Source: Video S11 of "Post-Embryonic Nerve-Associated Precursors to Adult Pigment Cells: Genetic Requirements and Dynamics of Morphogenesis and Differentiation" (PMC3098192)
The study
The authors ask where the precursors of adult pigment cells reside in zebrafish larvae during the larval-to-adult transformation, and how these cells behave in wild-type and mutant fish. They use markers, dye labelling and time-lapse imaging.

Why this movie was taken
It is one of the time-lapse movies used to look at the behaviour of mitfa::GFP+ cells below the skin. It shows a medial region near the base of the caudal fin, which contains a nerve plexus, in a kita mutant larva carrying Tg(mitfa::GFP). Single grey-scale panel: bright signal is GFP driven by the promoter of mitfa, a regulator of melanophore fate. Nerves have no marker of their own here, and the caption does not identify the dark spots. Red labels in the first frame mark "body" (left) and "fin" (right). In general, trunks were cultured ex vivo and imaged by epifluorescence every 20 or 30 min for 18–24 h; the exact interval and duration of this movie are not given, and there is no clock or scale bar.

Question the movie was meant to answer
What do mitfa::GFP+ cells in this region do over time, and where are they relative to the nerve plexus?

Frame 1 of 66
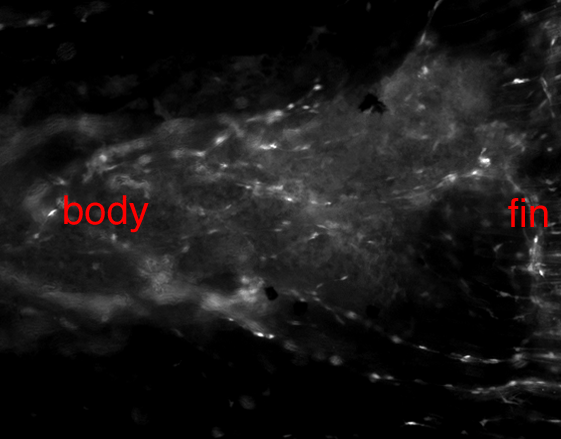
Adult pigment cells in zebrafish arise from neural crest-derived precursors held in reserve during larval life. Mitfa drives crest cells toward the melanophore fate, so GFP from its promoter marks cells with that program active; it does not prove a cell will make pigment, since uncommitted progenitors may also use the promoter. Peripheral nerves, with their glia, are a candidate home for such cells, and the movie asks whether cells around the plexus at the fin base stay put, move along nerves or leave them. This larva lacks functional Kita, the receptor tyrosine kinase that, in other work, supports melanoblast migration and survival, so the cells seen here are ones present without that signal.

At the start, mitfa::GFP+ cells are already numerous. Many are slender and lie end to end in beaded files that run from the body toward the fin, with two long files entering the ventral side of the fin base. Such alignment suggests cells following nerve branches, though vessels or fin ray edges could also guide them. Hazy patches in the body are probably deeper, out-of-focus cells or tissue. The few compact dark spots may be melanised cells, which would fit the mutant's shortage of melanophores. Motility cannot yet be judged.

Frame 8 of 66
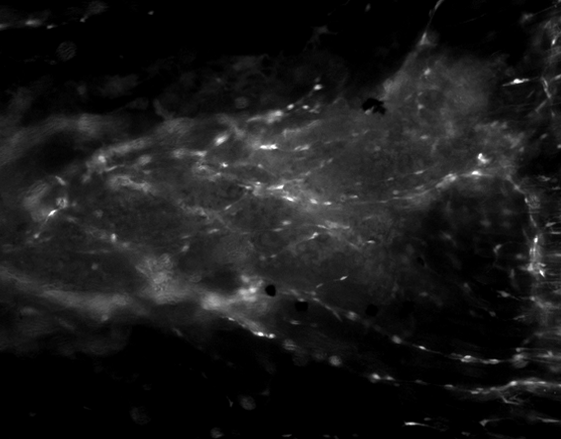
Most mitfa::GFP+ cells hold their places, and the network they outline keeps its layout. Both ventral files into the fin keep nearly the same beads, and the file bordering the fin base persists. The opening image is held until just before this frame, so the change probably spans only about one imaging step and says little yet about slow migration.

Through the middle of the fin base, slender cells and thin links now form a nearly continuous branching strand from the body toward the fin. This probably reflects a small focus shift that brings deeper cells into view, since many structures sharpen together; new processes or promoter activation would not be expected everywhere at once. The branching, converging pattern strengthens the idea that cells follow the plexus, though without a nerve marker it remains an inference.

At the dorsal end of this strand, the brightest cell looks smaller and more separate from its neighbour, possibly a real shape change. The dark spots stay essentially in place.

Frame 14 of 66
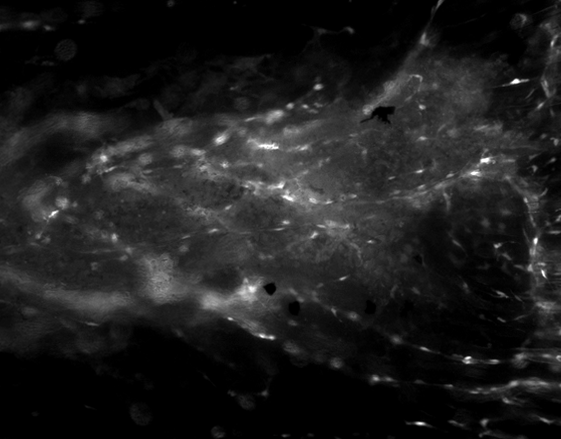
A mitfa::GFP+ network that stays largely in place now surrounds at least one actively remodelling dark cell. At the dorsal edge of the fin base, this cell changes from a compact, lobed mass to a branched one, then keeps a thin process toward the body while its main mass shifts slightly finward. Nearby GFP+ cells hold position, so tissue drift does not explain it. It is probably a living melanophore, although melanosomes spreading into existing processes could contribute to the shape change. If so, some melanised cells remain motile without Kita. The rounder ventral dark spots change less.

Along the presumed plexus most GFP+ cells keep their order, but one does not. In the dorsal of the two ventral files, a dim cell that first lies beside one bright, stationary cell slides bodyward until it abuts the next, staying on the file throughout. This is probably migration along a nerve branch. More small, short-branched GFP+ cells become visible in the dark part of the fin base, perhaps by extending processes or entering, but a focus change could also reveal them.

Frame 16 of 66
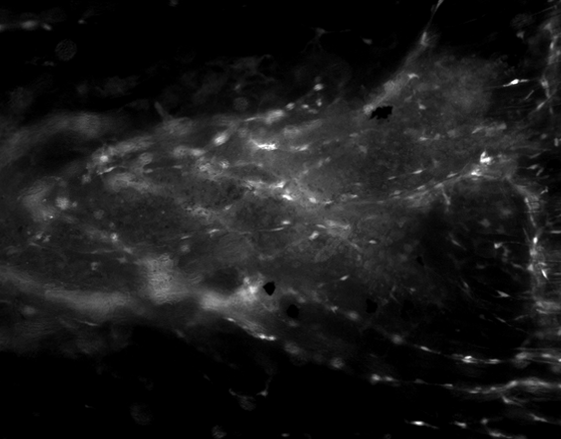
The melanised cell at the dorsal edge of the fin base withdraws its thin process. The process, which reached toward the body, shortens and is then gone, while the main mass stays almost in place and becomes a compact, ragged bar. The process therefore did not pull the cell bodyward. Retraction probably reflects actomyosin contraction after adhesion was lost, although melanosomes withdrawing from a persisting process would look similar.

Some mitfa::GFP+ cells are also dynamic. The bright cell at the finward end of the central strand reshapes from a low form into an upright, pronged one without leaving its place, and a hooked process near the dark cell shortens. Above the dorsal body margin, a small GFP+ profile appears to separate from a branched cell and shift finward, probably by migration. Deep in the body, one bright cell abruptly fades to a speck; death, loss of focus or movement out of the plane could explain this.

The central strand and ventral files keep their order, so motility so far is confined to individual cells.

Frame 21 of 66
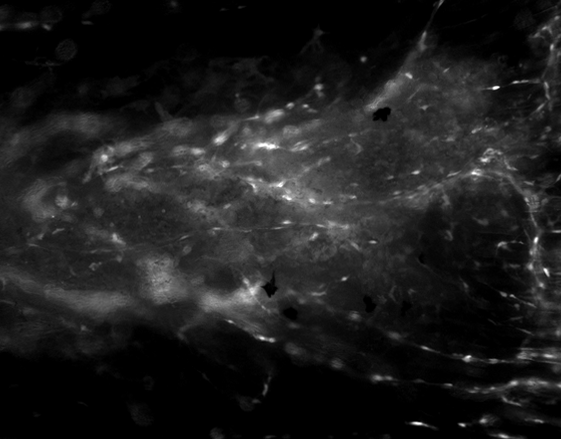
Two mitfa::GFP+ cells now travel along linear guides while the network around them stays put. In the dorsal of the two ventral files, a dim cell slides finward, passes a bright stationary cell and emerges on its fin side, still in line with the file. Its neighbours do not move, so this is a cell crawling along the file, probably a nerve branch. In the dorsal fin, another cell's bright body shifts steadily bodyward, and a thin, beaded link joins it to the file along the fin base; a second cell arriving behind it could supply part of the link.

At the finward end of the central strand, the bright pronged cell dims and gives way to thin, looped processes arching finward. It has probably spread and flattened, spreading its GFP over a larger area; overlapping neighbours could add to the loops.

One ventral dark spot, previously rounded, grows a pointed process dorsally. This strengthens the case that it is a living melanophore, and shows that dark-cell remodelling is not limited to the dorsal cell, which remains compact. The central strand keeps its order.

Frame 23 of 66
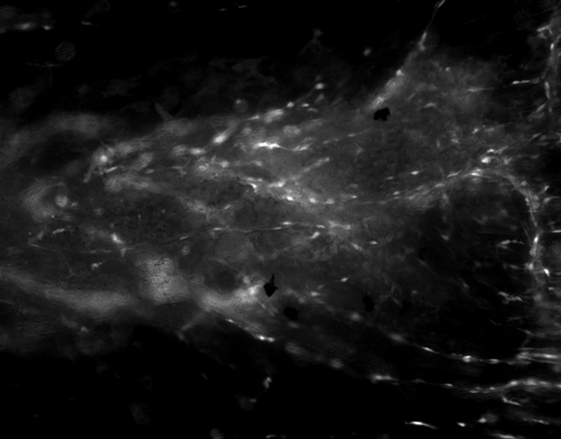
Several mitfa::GFP+ cells withdraw or reshape processes while their neighbours stay in place, so remodelling remains local. At the finward end of the central strand, the loops seen earlier draw back into a brighter, pronged cell. This supports reversible spreading and weakens the idea of overlapping neighbours. Finward of the pointed ventral dark cell, one elongated GFP+ cell shortens into a brighter, compact body. Below the ventral body margin, an elongated cell shortens too. Actomyosin contraction after loss of adhesion probably underlies these retractions.

In the dorsal fin, the bright cell body moves slightly further bodyward, then abruptly dims to a thin trace while the link behind it persists. It may have flattened or left the focal plane. The faint ventral dark spots fade, probably a focus or contrast effect, not cell loss. The pointed dark cell keeps its dorsal process. In the dorsal of the two ventral files, the cell that passed its neighbour reaches the fin end of the file and slows there; the other cells in the strand and files hold their order.

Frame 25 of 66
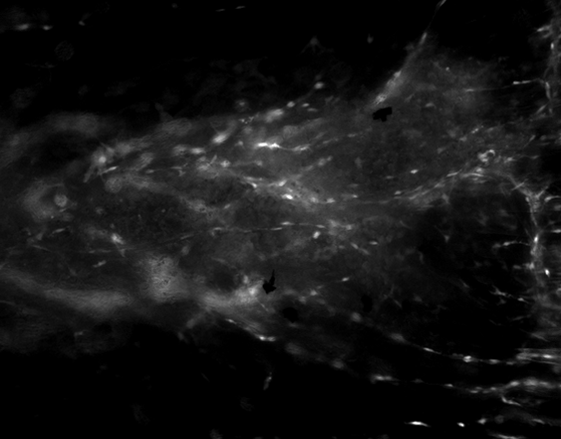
Single cells keep cycling between spread and contracted shapes, while the central strand and most cells in the ventral files hold their order. Just ventral to the thin mid-body file, a mitfa::GFP+ cell loses its tapered tail and becomes a small, bright, compact body, mostly in the last step. It has probably retracted its process and rounded up; rounding before division is possible, but no daughters are visible. At the finward end of the central strand, the pronged cell opens into a loop again, which supports reversible spreading. Below the ventral body margin, the recently shortened cell stretches out, then becomes thinner and dimmer.

Along the dorsal body margin, a small GFP+ profile shifts finward while the tissue beside it stays still, so it is probably a migrating cell. The dorsal dark cell broadens into a flatter bar with a short stub, and the ventral one keeps its process, consistent with living melanophores. Widespread slight dimming is probably a focus or exposure effect rather than promoter shutdown.

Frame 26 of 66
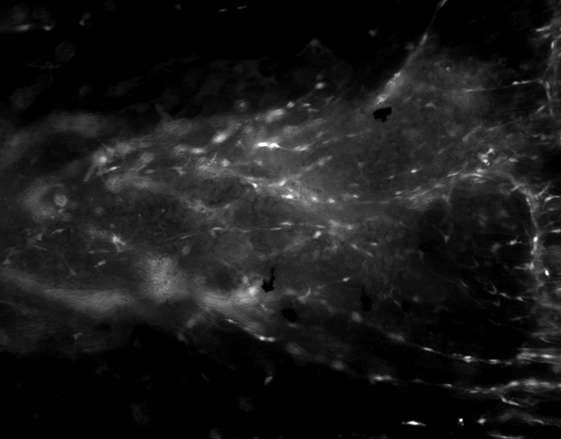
A mitfa::GFP+ cell breaks up in the ventral fin: a small, compact cell is replaced in one step by two unequal, rounded beads, while the bright cells on either side keep their form. Fragmentation of a dying cell fits; the unequal beads argue against an ordinary division.

Other cells keep switching between spread and contracted forms. At the finward end of the central strand, the open loop collapses again into a bright, pronged cell, a further turn of the reversible spreading described before. Below the ventral body margin, the thin, stretched cell shortens into a compact body. Finward of the pointed dark cell, a GFP+ profile that was a small spot now shows a curved process, probably newly extended.

The compact cell beside the mid-body file stays single, which gives no support to division. At the dorsal body margin, the small GFP+ profile that had shifted finward stays where it is. The faint ventral dark spots are distinct again, supporting a focus or contrast effect rather than cell loss. One now shows a dorsal point, perhaps a process like its neighbour's, while the dorsal dark cell barely changes.

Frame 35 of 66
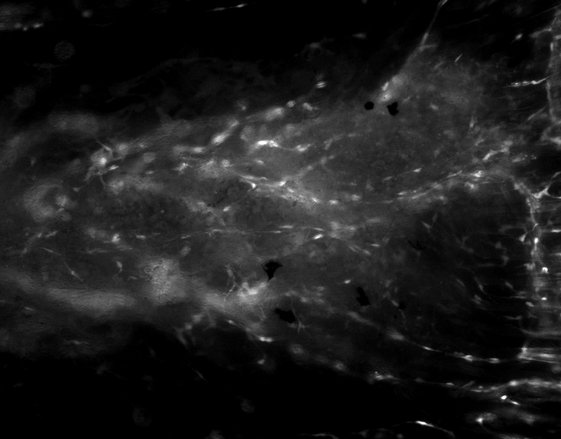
A mitfa::GFP+ cell leaves its file. On the dorsal of the two ventral files, the cell that had been moving along it sends a thin process ventrally and bodyward, detaches, crosses the gap as a slender and then rounded body, and reaches the more ventral file. Both files stay still. The authors identify these files as peripheral nerves, so this is a cell quitting one nerve and joining another.

The dorsal dark cell resolves into two bodies. It spreads, opens pale gaps, then separates within one step into a small body on the body side and a larger one finward, which round up and move apart. In another kita mutant tail from the same study, dividing melanophores pass through the same stages, so division is likely, although the unequal sizes leave fragmentation possible. The pointed ventral dark cell shifts dorsally into the region of its former process, probably true translocation.

The beads of the broken-up ventral fin cell fade; one remnant hops bodyward and settles on the more ventral file, perhaps carried by an unlabelled phagocyte. In the dorsal fin, the cell that had moved bodyward returns finward along the same line, so that journey was an excursion.

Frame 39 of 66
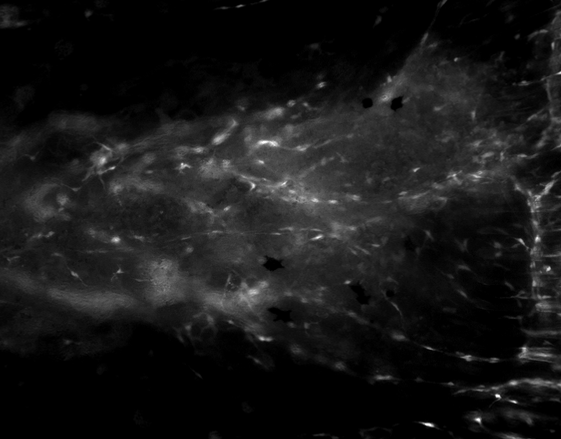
The pointed ventral dark cell completes what looks like a step of migration by withdrawing its rear. Its ventral tail shortens almost at once and disappears, while the main mass stays dorsal and puts out short points, including one directed finward. Tail retraction after the body's advance favours true translocation over melanosome transport alone, though melanosomes leaving an unseen, persisting tail remain possible. Nearby dark cells also become more angular, and a small rounded dark body finward of them shifts dorsally and bodyward past a slender GFP+ cell that stays put. The two dorsal dark bodies move slightly further apart and become nearly equal in area, as the smaller one spreads again, which fits the daughters of a division better than melanosomes clustering within one cell.

Among mitfa::GFP+ cells, the one that changed files now lies as a slender body against the ventral side of its new file and creeps slowly bodyward along it. The oblique cell at the finward end of the central strand breaks up into shorter, dimmer profiles, probably through renewed reshaping. A curved cell in the ventral body becomes short-branched. The central strand and mid-body file keep their order.

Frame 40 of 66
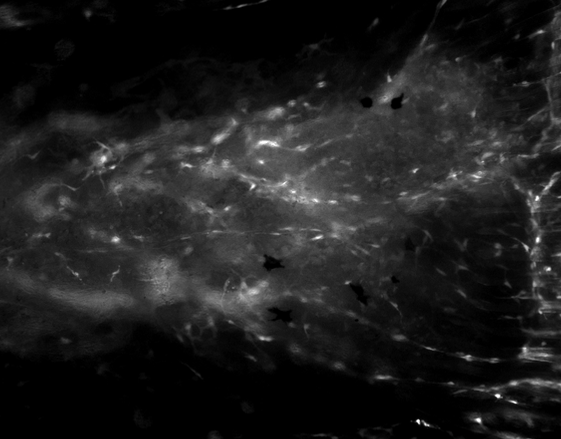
A very bright, elongated mitfa::GFP+ cell in the ventral fin breaks into a row of bright beads in this single step, without losing much of its signal yet. Sharp beading of the whole cell fits the onset of death by fragmentation, although contraction into varicosities would look similar at first.

The small melanised body finward of the ventral dark cells moves again, now dorsally and slightly finward, and becomes smaller and more angular. GFP+ files around it hold position, so tissue drift does not explain the shift. It is probably a motile pigment cell, although a phagocyte carrying melanin would look similar. Other dark cells remodel in place: the finward member of the dorsal pair extends a dorsal point, and the two remain separate.

Several GFP+ cells also change shape. Above the body end of the central strand, a branched cell flattens into a slender form. In the ventral body, the short-branched cell becomes elongated and curved again, so its branching was reversible. Below the body, an elongated cell shortens and brightens, probably by contracting. The cell that changed files stays against its new file, and the central strand and mid-body file remain intact.

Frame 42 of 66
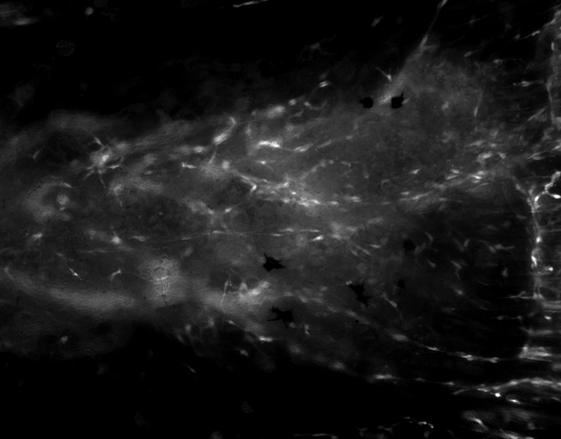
A mitfa::GFP+ cell in the ventral fin is being lost. The row of bright beads it broke into spreads apart and dims, and its total signal falls by about two thirds in these two steps while cells nearby stay bright. Spreading would redistribute the GFP rather than remove it, so death with clearance of the fragments is likely. In other work, fragmentation followed by rapid disappearance marks dying mitfa::GFP+ cells and differs from slow drift out of focus (PMC3420941).

Elsewhere cells remodel in place. The pointed ventral dark cell, earlier an oblique bar, broadens at its dorsal end and sends a point bodyward, probably renewed protrusion after its tail retraction. The small dark body finward of it shifts finward and slightly ventrally, so its path is not straight.

Several GFP+ cells spread: a compact one between the bright branched cell and central strand becomes slender and pointed, one beside the dorsal dark pair extends a thin process away from the body, and one at the fin-base file opens into a loop. Meanwhile, the curved ventral-body cell shortens again, so opposite shape changes occur simultaneously, which argues for local control rather than a tissue-wide signal.

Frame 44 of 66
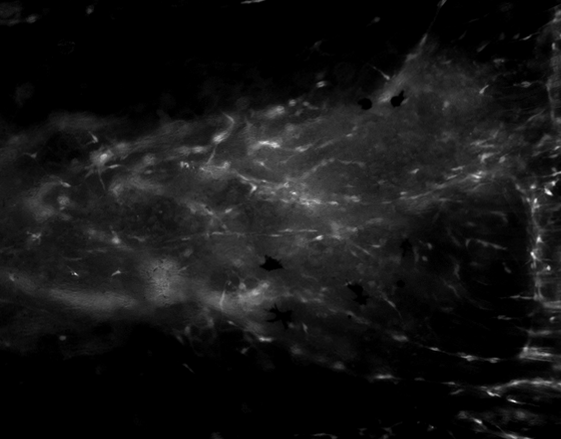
A second mitfa::GFP+ cell, between the bright branched cell and the central strand, may be dying. The slender, pointed form I read as spreading becomes lumpy and brighter, then resolves into a row of small separate beads, while nearby cells hold their places. Apoptotic fragmentation fits, and in other work embryonic melanocytes lacking Kita die (PMC1781495). Contraction into varicosities joined by threads too dim to see would look similar, so the beads' fate will matter. The cell that broke up in the ventral fin is now reduced to a few dim dots.

Elsewhere, reversible remodelling continues. The looped cell at the fin-base file collapses into compact profiles, mostly in the last step, while a cell in the dark part of the fin base stretches into a longer process. The bright branched cell loses several arms, although overall dimming may hide thin ones.

Among the dark cells, the most ventral extends slender arms into a star shape, supporting living melanophores. The blurred finward body lengthens ventrally without clear net travel. The central strand persists, and the GFP+ cell that changed files still lies close to the more ventral file.

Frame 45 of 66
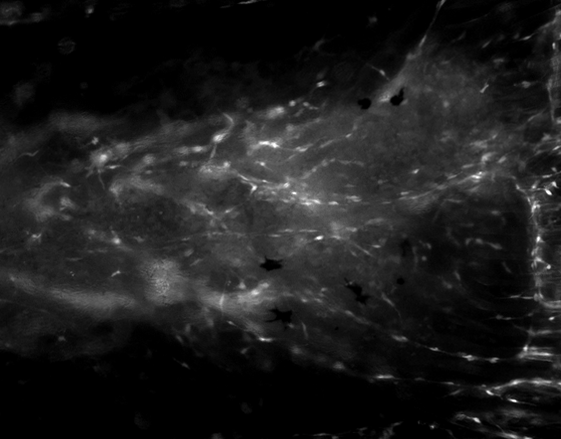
Two mitfa::GFP+ cells lose most of their signal in one step. The row of bright beads between the bright branched cell and the central strand fades to about half and becomes a few dim, rounded profiles, while the cell beside it brightens, so general dimming does not explain it. In the ventral body, a compact cell that had been steadily bright drops about fivefold to a couple of dots, and the neighbouring cell is unchanged. The ventral-body loss is the clearer case for death by fragmentation and clearance; the beads may instead have left the focal plane, because their remnants are blurred. No engulfing cell is visible.

The melanised cells keep remodelling in place. The most ventral one pulls in its dorsal arm and stretches bodyward, its finward neighbour extends a thin, forked dorsal process, and the dorsal pair remains separate. In the dark part of the fin base, the recently lengthened GFP+ process shrinks to short profiles, probably by retraction. The central strand and ventral files hold their order, so any loss is confined to single cells.

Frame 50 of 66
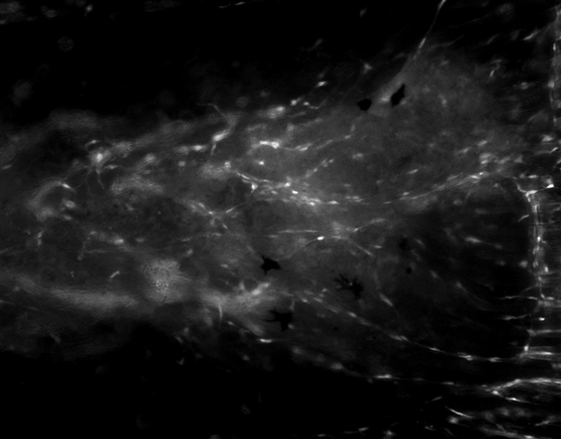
The mitfa::GFP+ cell that had changed files now leaves the second file too. After lying along its ventral side for many frames, the slender cell pulls clear in the last steps and moves ventrally and bodyward into tissue where no file is visible. The files keep their positions, so this is migration away from a nerve, not drift.

Beside the mid-body file, another GFP+ cell sends a long, thin process toward the nearest ventral melanised cell. The process gets close while the bright cell body stays put, so this is probably protrusion without translocation; contact cannot be judged in this projection.

Among the dark cells, the finward ventral one spreads from a forked shape into a many-armed star and shifts slightly bodyward and dorsally, while its bodyward neighbour contracts into a compact, angular form. Opposite changes in neighbours again favour local control. The small round body finward of them shrinks and moves dorsally and finward, largely in one step; it could be a motile cell or fragment. The dorsal pair stays separate.

At the suspected death site, two dim, rounded profiles remain, so loss there is not settled. The ventral-body cell that vanished has not returned.

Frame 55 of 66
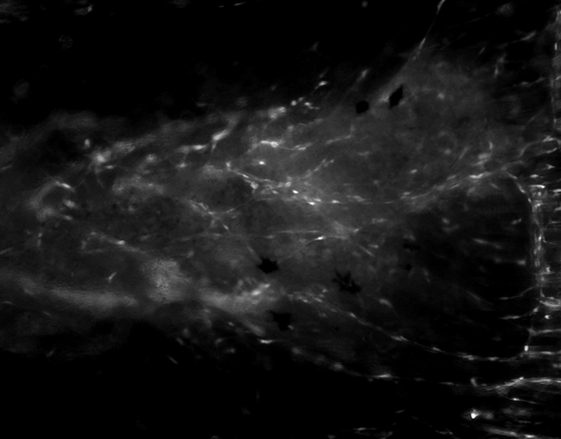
The mitfa::GFP+ cell that left the ventral file keeps travelling. It moves two to three of its own lengths further ventrally and bodyward, as a dim, slender body pointing along its path, while the files behind it hold still. This is sustained, directed migration away from the nerves.

Among cells that stay, retraction dominates. At the dorsal corner of the fin-base file, a bright, branched cell bends, loses its bodyward arm abruptly and gathers into a compact body on the fin side, then becomes a dimmer bar. The file behind it persists as a continuous curve, so this looks like local contraction and respreading, probably actomyosin-driven. In the ventral fin, an oblique, slender profile gives way to a bright, compact one, probably the same cell contracting. Just dorsal to it, a forked cell on the file loses a limb and gains a hooked bodyward end.

The cell that reached toward the ventral melanised cell elongates in place; its process persists, and neither cell moves closer, so there is no sign of attraction.

The melanised cells diverge again: the bodyward ventral one puts out short points, the most ventral withdraws its bodyward arm, and the dorsal pair rounds up but stays separate. The finward star shifts slightly bodyward.

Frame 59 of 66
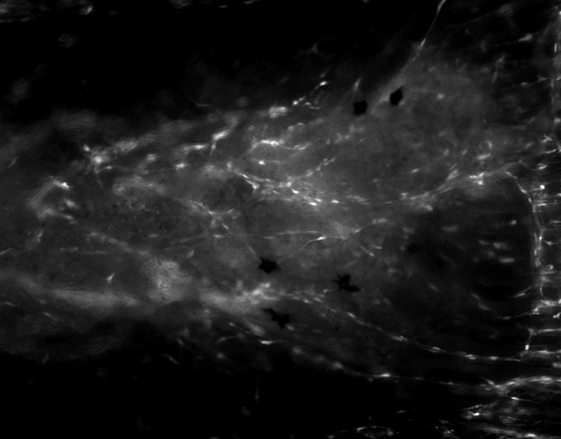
Several mitfa::GFP+ cells test and reverse positions. On the more ventral file, the hooked cell lifts off dorsally, rounds up just beside the file and then rejoins it as a slender body, so cells can detach from a nerve briefly and return. The cell that migrated away from this file pauses, neither returning nor going further.

In the ventral fin, the bright, contracted cell holds its form at first, then opens into thin, branched profiles, probably by respreading. At the dorsal corner of the fin-base file, the recently dimmed bar largely disappears, by further flattening, movement or loss of focus. At the suspected death site, signal roughly doubles and a compact, short-branched cell is present, so either the cell survived or another has taken its place.

The finward star pulls in its ventral arms, while the most ventral melanised cell grows an oblique arm bodyward and dorsally. These opposite changes again favour local control. The small round dark body farther finward jumps finward by several of its own diameters and blurs, and the hazy branched one dorsal to it stays.

The process reaching toward the ventral melanised cell persists without either cell approaching, which suggests an anchored or guided process rather than attraction.

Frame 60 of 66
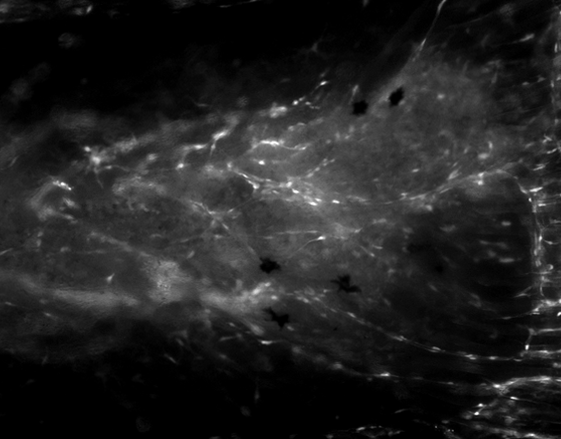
The cells keep reshaping in place over this single step. Near the dorsal body margin, the thin curved link between a mitfa::GFP+ cell and the bright spot ventral to it, at the suspected death site, becomes thicker and continuous. The spot also brightens. A living cell with a growing process fits this better than remnants of a dead one, although the whole field is brighter in this frame. In the ventral fin, the recently respread cell loses its branched form and becomes an oblique, beaded profile, a further turn of reversible remodelling.

The bodyward ventral melanised cell broadens finward with short points, while the dorsal pair changes from smooth to ragged outlines and stays separate. These small protrusions, or melanosomes spreading into fine processes, fit living melanophores without net travel.

The process aimed at the bodyward ventral melanised cell persists but is fainter near its tip; its bright body stays put, so there is still no sign of attraction. The central strand and ventral files are unchanged, so remodelling remains confined to individual cells.

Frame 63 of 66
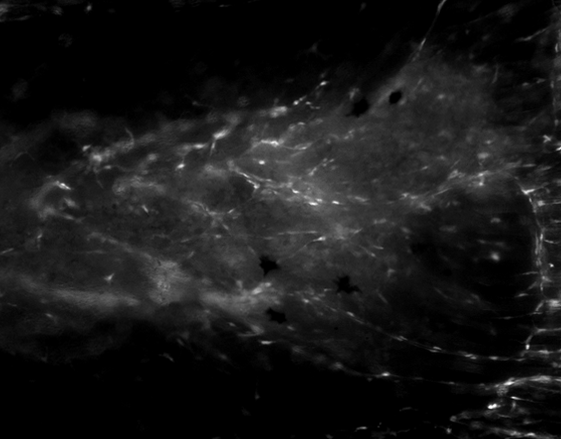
The mitfa::GFP+ cells keep cycling between extended and gathered forms, and one of them travels as it does so. In the ventral fin, the beaded cell forms a curved profile reaching dorsally and finward, then contracts into a bright, compact body at that advanced end. Its body has thus shifted toward the more ventral file, a step of protrusion followed by retraction of the rear. In the dark part of the fin base, an elongated cell brightens and then rounds up, mostly in the last step. Retraction is likely; preparation for division is possible, but no daughters are visible. The branched cell near the dorsal body margin gains a thin curved process finward, despite slight overall dimming. The link noted nearby thins as its ventral end brightens and gathers, then is clear again, which favours a dynamic process over a focus effect.

The most ventral melanised cell withdraws its recent oblique arm, so that protrusion led to no travel, while its dorsal neighbour switches from finward points to a ventral one. In the dorsal pair, one cell extends a bodyward point as the other becomes smooth, again favouring local control. The central strand and ventral files persist.

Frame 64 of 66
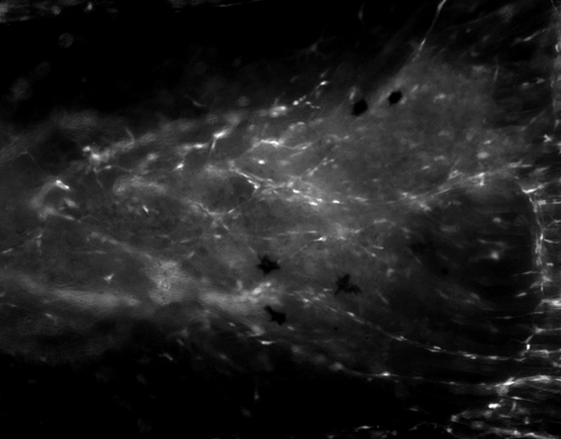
The melanised cells again change shape out of step with one another, while the mitfa::GFP+ network stays put. In the dorsal pair, the bodyward cell draws in its point and rounds up as its partner becomes slightly angular, so the two have swapped form. The most ventral melanised cell regrows an oblique dorsal, bodyward arm, the bodyward ventral cell trades its ventral point for short lateral ones, and the finward star opens into finer branches with pale gaps. Cyclic protrusion without travel fits local cytoskeletal control, although melanosomes moving in and out of persisting processes would look similar.

In the dark part of the fin base, the GFP+ cell that had rounded up dims and widens without resolving into daughters, so contraction and respreading now seems likelier than division. The process aimed at the bodyward ventral melanised cell is clearer, and the contracted ventral fin cell stays compact. The two blurred finward dark bodies are faintly visible again, so focus probably explains their fading. The central strand and ventral files persist.

